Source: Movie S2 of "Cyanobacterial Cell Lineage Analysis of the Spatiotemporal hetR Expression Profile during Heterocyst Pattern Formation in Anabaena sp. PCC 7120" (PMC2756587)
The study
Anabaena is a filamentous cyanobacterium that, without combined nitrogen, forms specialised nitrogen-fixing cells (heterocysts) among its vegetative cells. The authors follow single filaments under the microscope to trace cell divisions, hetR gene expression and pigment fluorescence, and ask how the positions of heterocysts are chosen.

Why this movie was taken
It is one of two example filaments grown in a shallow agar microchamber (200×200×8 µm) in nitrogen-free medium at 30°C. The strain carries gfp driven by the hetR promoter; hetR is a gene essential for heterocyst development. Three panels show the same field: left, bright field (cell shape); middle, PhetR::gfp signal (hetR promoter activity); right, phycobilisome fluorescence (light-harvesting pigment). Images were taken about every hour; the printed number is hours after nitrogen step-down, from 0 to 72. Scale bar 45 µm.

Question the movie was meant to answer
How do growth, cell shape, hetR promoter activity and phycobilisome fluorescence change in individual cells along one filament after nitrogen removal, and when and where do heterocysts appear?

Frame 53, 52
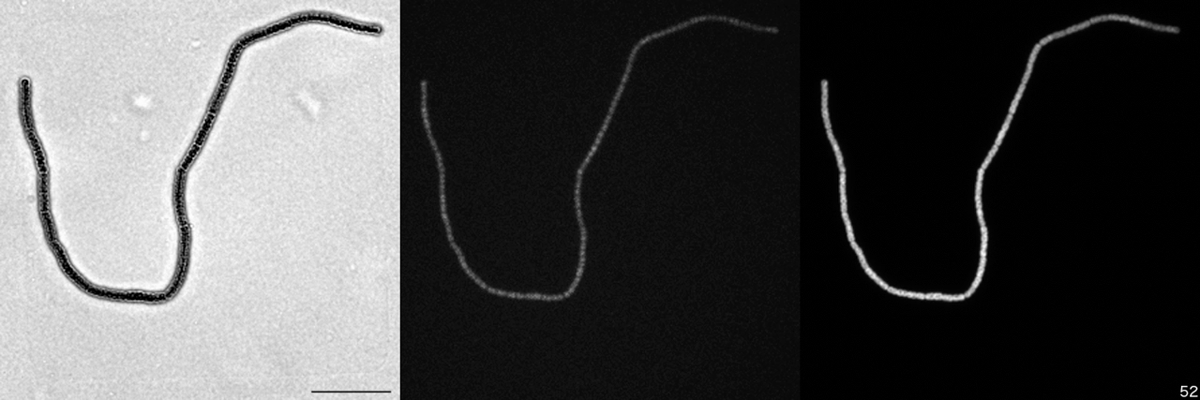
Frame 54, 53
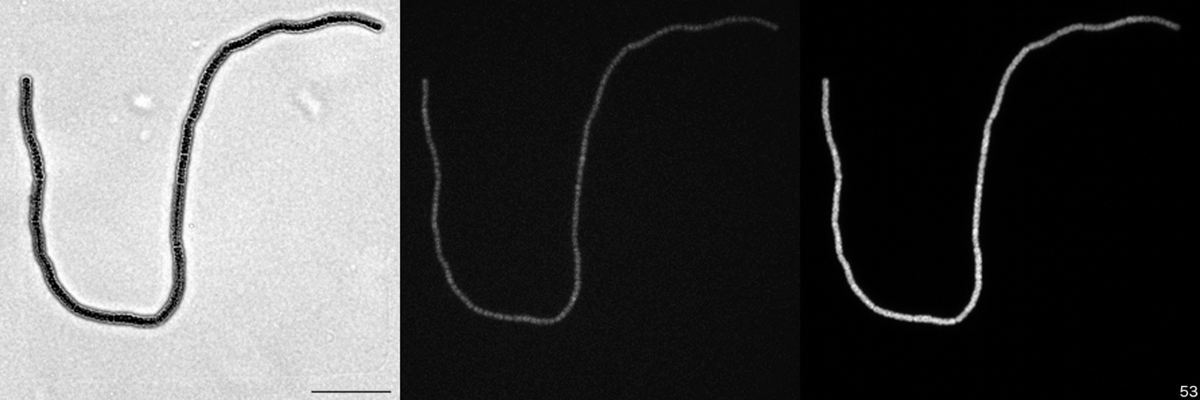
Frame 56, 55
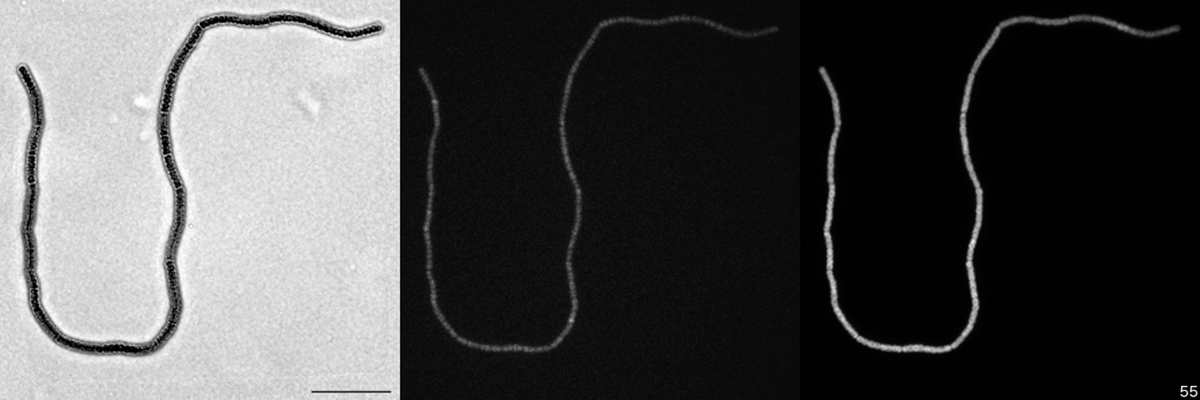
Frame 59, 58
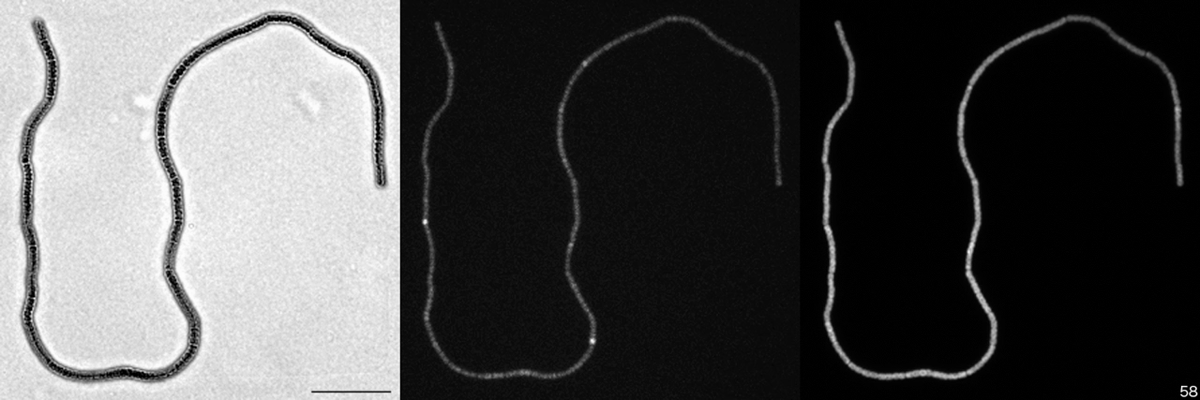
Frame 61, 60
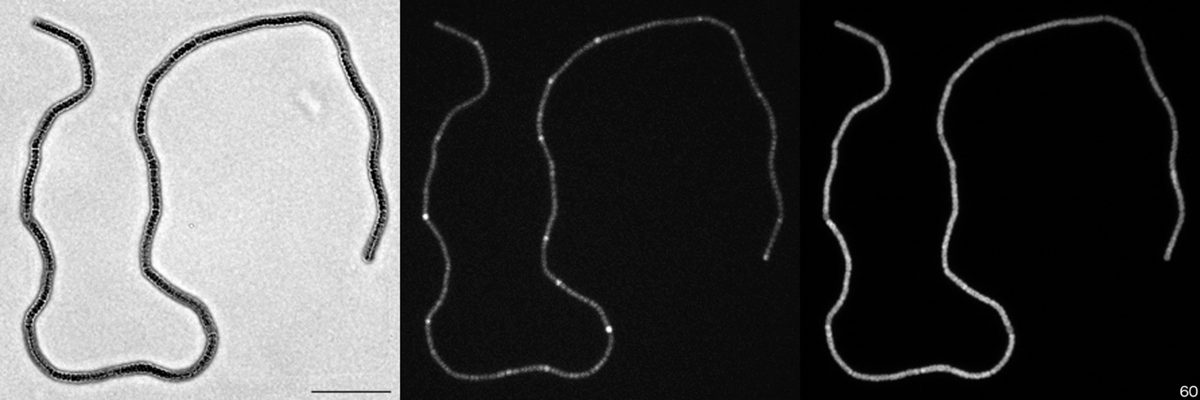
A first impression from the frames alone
Kinked or pale cell junctions may mark future heterocyst sites hours before the hetR reporter rises. Seen: at 52-53 h the inner arm has two small kinks, roughly 12-13% and 18% along the chain. The 18% position becomes an early PhetR::gfp cell at about 56 h, and a pale septum near 12-13% at 58 h becomes a bright cell by about 60-62 h. Earlier kinks near 60% and 80% also fall close to bright cells at 62 h. Inference: a junction's age, constriction or reduced exchange may bias which neighbour escapes inhibition, so structure could precede hetR activation. Main caution: matching relies on relative position during near-uniform growth. With about seventeen sites by 60 h, some matches are expected by chance, and the enduring 40% bend has no clear match.

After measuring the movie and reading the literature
Pale, kinked junctions did not predict heterocyst sites
In the one Anabaena filament that could be tested, pale cell-cell junctions seen before heterocysts appear are real and match the filament's oldest cross-walls, but only 2 of 18 cells that later turned on hetR lay close to one of the eight palest, as chance predicts.

Limits first: this is one filament. Movie S1 gave seven sites and no positive control, so the result is unreplicated; exchange across septa cannot be measured here at all.

The first reader proposed that pale or bent junctions at 52-53 h foretell which cells switch on hetR. I straightened frames 46-64 and warped each onto the one before, so points could be followed as material.

The structures are real: pale junctions persist from frame 47, and small kinks occur on the inner arm. The two headline matches differ. The pale septum at 12-13% is not the site that brightens: it stays at 0.136 while the bright cell is at 0.127, nearly three cells away. The 18% kink does coincide with the early bright cell at 0.186, but leads GFP by only 1-3 h.

At 51-53 h, 2 of 18 later-bright sites lie near a top-8 pale junction and 2 of 18 near a top-8 kink, with 1.6 expected for each. The same paleness score finds proheterocysts once formed (11 of 18, 3.3 expected, p=0.004). Not everything was null: 24 kinks in frames 47-50 hit 9 of 18 sites (5.0 expected, p=0.025, uncorrected), an effect that weakens by 51-53 h (p=0.16), and kink scores at sites rise above chance from frames 54-58, when three sites are already brightening. A weak bias is therefore not excluded.

From frame 58 the 15 later sites become pale, one or two frames before GFP is significant. With hourly frames, uncorrected tests and a slow reporter, I read this as the start of differentiation (inference).

What are the pale junctions? Published lineage S2B fits this filament: heterocysts match bright sites to about one cell. Its founder borders and septa formed by about 10 h lie within 1% of length of 8 of the 8 strongest pale junctions (2.2 expected, p=0.002) and 13 of the top 16 (4.4 expected). Borders were read by eye, and three of the 16 do not match. In the lineage, 2 of 34 heterocysts touch one of these 13 walls, 1.9 expected. Septa of intermediate age remain untested.

The paper does not discuss junction appearance; its view that sites are chosen late agrees with this. Septal remodelling (abstract) and loss of divisome proteins during differentiation are ordinary candidate reasons for late changes, untested here.

Verdict: structures confirmed, prediction not supported. What remains is modest: in this filament, the strongest pale junctions appear to mark the oldest walls.

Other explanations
1. Early pale or bent junctions bias which neighbour differentiates (first reader). For: pale 0.072 and 0.422 lie within 1 cell of sites 0.069 and 0.424 (2 of 8); top-24 kinks in frames 47-50 hit 9 of 18 sites, p=0.025. Against: 6 of the 8 pale junctions are 2.8-6.1 cells from any site; 2 of 18 at 51-53 h for both marks; the kink result is one of several thresholds and is not kept at 51-53 h (p=0.16). About 8-10%.

2. A short lead: proheterocysts become pale or bent 1-2 h before GFP passes threshold. For: frames 58-59, 15 later sites, p=0.015 and below 0.001. Against: 18 frames tested without correction, hourly sampling, GFP maturation delay, no support in Movie S1 (7 sites, underpowered). About 40% that a small visible lead exists; it would not show cause.

3. Bending selects the site. For: late enrichment (frames 63-64, top-8, p=0.009), and the nominal early kink result above. Against: mean kink at sites at chance in frames 47-50 and 52-54 (p=0.50, 0.33). Bending as a consequence is simpler. About 4%. Untested mechanically.

4. Focus or contrast artefact makes the pale junctions. Against: marks move with the material over more than 10 frames and match lineage borders, 8 of 8. About 5%.

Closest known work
Nearest, opened: PMC2756587 (source). Same filament and lineage; concludes sites are chosen late, not by initial state. Left as new: only the match between persistent pale junctions and oldest septa (8 of 8, one filament) and the negative test of those septa (2 of 34).
PMC4382288 (opened, passages): hetR fluctuations correlate over 2-3 cells through intercellular transfer, more than through division; no junction appearance or age in passages read.
PMC7845620 (opened, passages): communicating and non-communicating cells coexist; not linked to septum age or later heterocyst position in passages read.
PMC7380572 (opened, passages): ZipN lost in proheterocysts, Z-rings in immature heterocysts; change during differentiation.
PMC9503725 (abstract only): septa rebuilt and narrowed during differentiation.
PMC10915651, PMC11178357 (abstracts only): proheterocyst reversal; filament buckling.
Searches 18, 19, 25, 27, 38 returned no paper on septal age or bends predicting heterocyst position; this is a limited search.

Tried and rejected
Matching by relative position alone was replaced by tracked material coordinates. Movie S1 traces failed or drifted at first and were redone on the GFP panel, but the S1 test has no positive control. Movie S2 frames 1-45 were traced but not aligned, so septal age rests on Figure S2B. Whether heterocysts favour septa of intermediate age was only looked at informally and is left open. Movie S3 was opened but not measured.

